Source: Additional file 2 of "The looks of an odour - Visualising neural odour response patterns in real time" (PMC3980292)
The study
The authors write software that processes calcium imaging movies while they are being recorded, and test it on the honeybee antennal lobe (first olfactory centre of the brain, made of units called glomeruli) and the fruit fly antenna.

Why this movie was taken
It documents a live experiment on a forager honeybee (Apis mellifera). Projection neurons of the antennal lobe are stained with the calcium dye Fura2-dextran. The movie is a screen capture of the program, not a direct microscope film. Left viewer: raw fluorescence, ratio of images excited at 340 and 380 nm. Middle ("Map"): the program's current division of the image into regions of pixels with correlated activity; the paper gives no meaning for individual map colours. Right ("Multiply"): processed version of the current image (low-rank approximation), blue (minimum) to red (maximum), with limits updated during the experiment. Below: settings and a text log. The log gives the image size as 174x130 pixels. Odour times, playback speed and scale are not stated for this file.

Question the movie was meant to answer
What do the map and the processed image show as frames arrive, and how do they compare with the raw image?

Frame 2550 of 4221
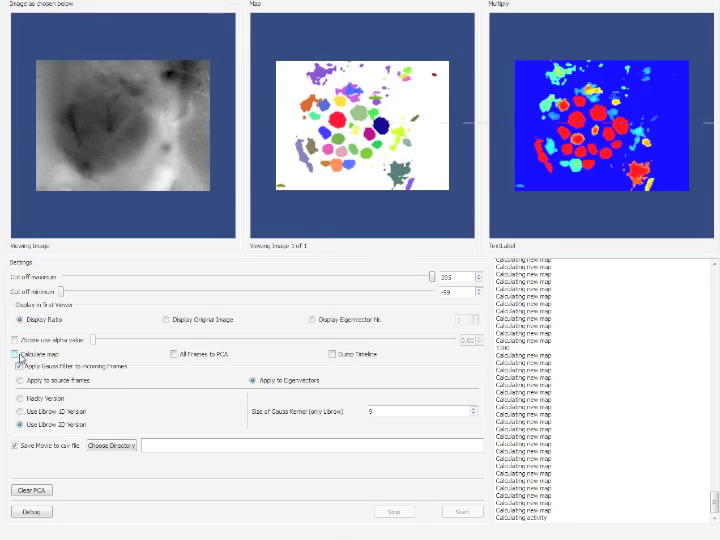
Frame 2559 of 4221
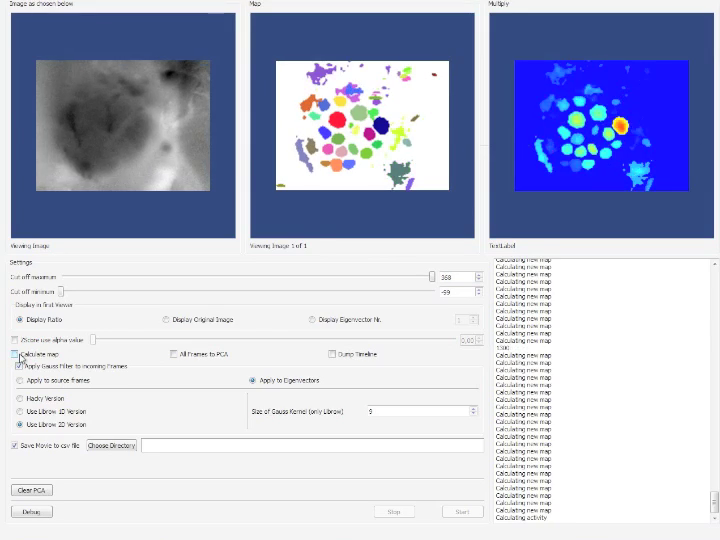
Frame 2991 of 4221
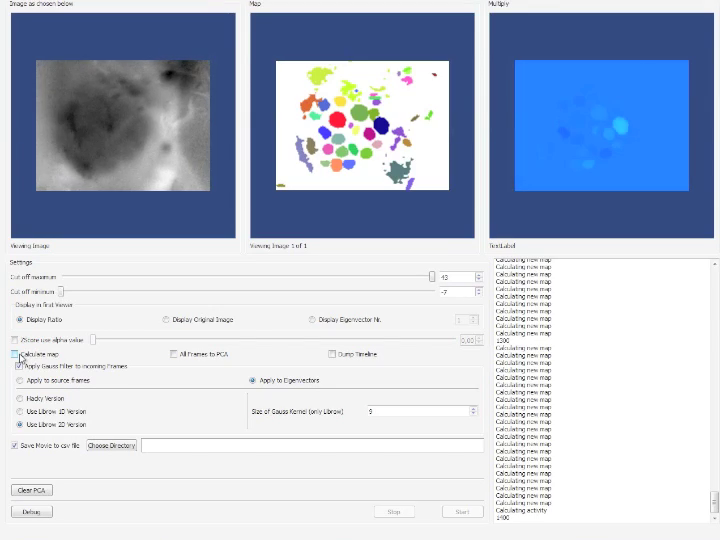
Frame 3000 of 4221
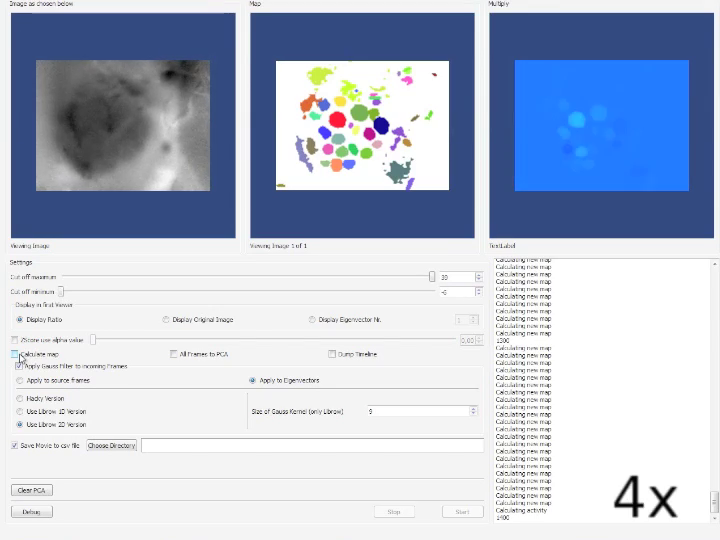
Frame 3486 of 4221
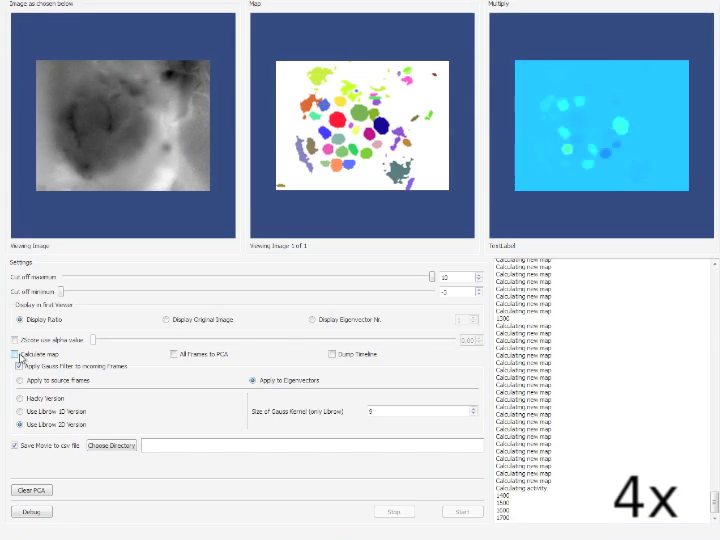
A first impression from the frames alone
The display limits shrink like a running average after one huge first value, so the apparent strength of neural peaks is distorted over the whole readout. Seen: the upper limit falls smoothly from 395 and 368 to 180 (2630), 93 (2741), 62 (2851), 45 (2962), 25 (3073), 17 (3184), 13 (3295), 11 (3406) and 7 (3810 to the end). Counting 4x frames four times, most of the fall is close to 1/(time since the switch) plus a small constant of about 2; for example 93, 62 and 45 fall at about 190, 300 and 410 frames after the switch. Inference: the limits are probably cumulative means of each image's extremes, dominated by the first readout images. The growing contrast between glomerular units is then largely display sensitivity, not increasing neural activity. A peak near maximum around 3400-3486 (limit about 10-11) would be larger than one near maximum at 4062 (limit 7). The notes report narrowing limits but not this law or the reversed ranking of peaks.

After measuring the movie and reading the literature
Start-up artefact inflates a live brain display's scale
In this live display of bee brain activity, the colour limits behave like a running average that a start-up surge of about 25 images pushed far too high, so the growing contrast between brain units comes mostly from the colour scale shrinking and not from the neurons becoming more active.

Two things could not be tested: the program's code and a second recording. What follows describes one movie of one bee.

The processed viewer is meant to show which units of the bee's antennal lobe are active. When readout starts nearly all units glow; they fade, and lively bright and dark units gradually emerge. Read naively, that is a whole-lobe response followed by growing spontaneous activity. It is probably neither.

Seen: the limit boxes are legible and the log counter gives image number. Beyond the first 25 images the upper limit follows 2798/n + 3.1 and the lower -369/n - 2.1. This beats exponential and pure power-law forms in 6 of 6 refits of the upper limit; a looser power law plus constant does slightly better, with exponent 0.93-0.98. The reader's law holds, but the surge is not one huge value: implied image maxima fall from 395 through 234 and 104 over about 25 images.

The rule was tested forward. Image extremes decoded from colour and averaged cumulatively predict the upper limit within 0.5 at 8 of 8 checkpoints and the lower within 0.6. The decoding uses the displayed limits, and a cruder colour ramp does worse, so this is support, not proof.

Inferred: the surge is start-up of the high-pass filter named in the Methods. All 16 units measured decay together, near 7.3 images, with no step in the raw viewer. Against this, the stated 0.025 Hz would give about 32 images for a first-order filter, so another start-up step remains possible.

Consequences: after image 40, decoded size grows in 1 of 16 units, while its share of the colour scale grows in 16 of 16. Early and late normal-speed frames (25 v 31) do not differ in unit maximum (p = 0.30) but differ strongly in displayed range (p = 2e-10). One result goes the other way: the last stretch exceeds the 4x part (3.6 v 1.9, p = 0.018). Frame blending at 4x might explain that; a modest late rise is not excluded.

Peaks are mis-ranked: the one at 3361 is about 10.4 yet looks less red than 3857, which is clipped at 7 and could be larger, and 4057, about 6.5. The 3400-3486 peak was not found. By the end about 4.4 of the upper limit is left over from the surge, against 0.6 of the lower, so bright peaks are muted while troughs reach the blue end in about half of the last 31 sampled frames.

The paper says limits are updated and data filtered; the rule and its effect are not given in what was read. This is a display artefact of modest interest.

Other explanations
(a) One huge first value: rejected; n x limit needs about 25 images to level off. Under 5%.
(b) Exponential forgetting instead of a cumulative mean: poorer in 6 of 6 refits. About 5%. A running min-max is excluded because the upper limit falls.
(c) Real whole-lobe response at the switch, to odour or light: against it, it starts on the first readout image, all 16 units share one time constant, lower-right and left-edge clusters that look unlike glomeruli also fade, and the raw viewer does not change. For: odour times are not stated. About 8%.
(d) Start-up of another adaptive step (z-score, projection): the projection had already run for about 1384 images by the log count, but the display branch had not. About 17%, raised because the decay does not match the stated cutoff.
(e) Real growth of activity: not seen in 15 of 16 units. Against my reading: the last 1x stretch has larger unit maxima than the 4x part (median 3.6 v 1.9; p = 0.018). Compared with the early 1x stretch it is not significant (3.6 v 2.2, p = 0.30). Blending of frames in the 4x part could explain this; a modest late rise is not excluded.

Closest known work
Nearest: PMC3980292 (opened), the source: same software and film; says limits are updated and data filtered. Left as new: the averaging form, the start-up surge and its effect on how peaks look.
PMC3817809, ImageBee (passages opened): offline version, min-max colour per row, each pixel normalised to its pre-odour mean; no running limits.
PMC6503944, real-time fMRI detrending (passages opened): exponential moving average as an online high-pass filter with a convergence interval at the start that can affect reliability. Same kind of start-up problem; no colour limits.
PMC13658753 (title and abstract only): colour maps in radiology can mislead.

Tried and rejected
Exponential and pure power-law limits. Single huge first value. Brightness change in the raw viewer at the switch (none). Growing unit amplitude (1 of 16 units; early v late 1x p = 0.30). Near-maximum peak at 3400-3486 (not in sampled frames; the large one is at 3361). Plain HSV colour decoding (fits the forward test worse). Literature searches for a described case of this display: none found.

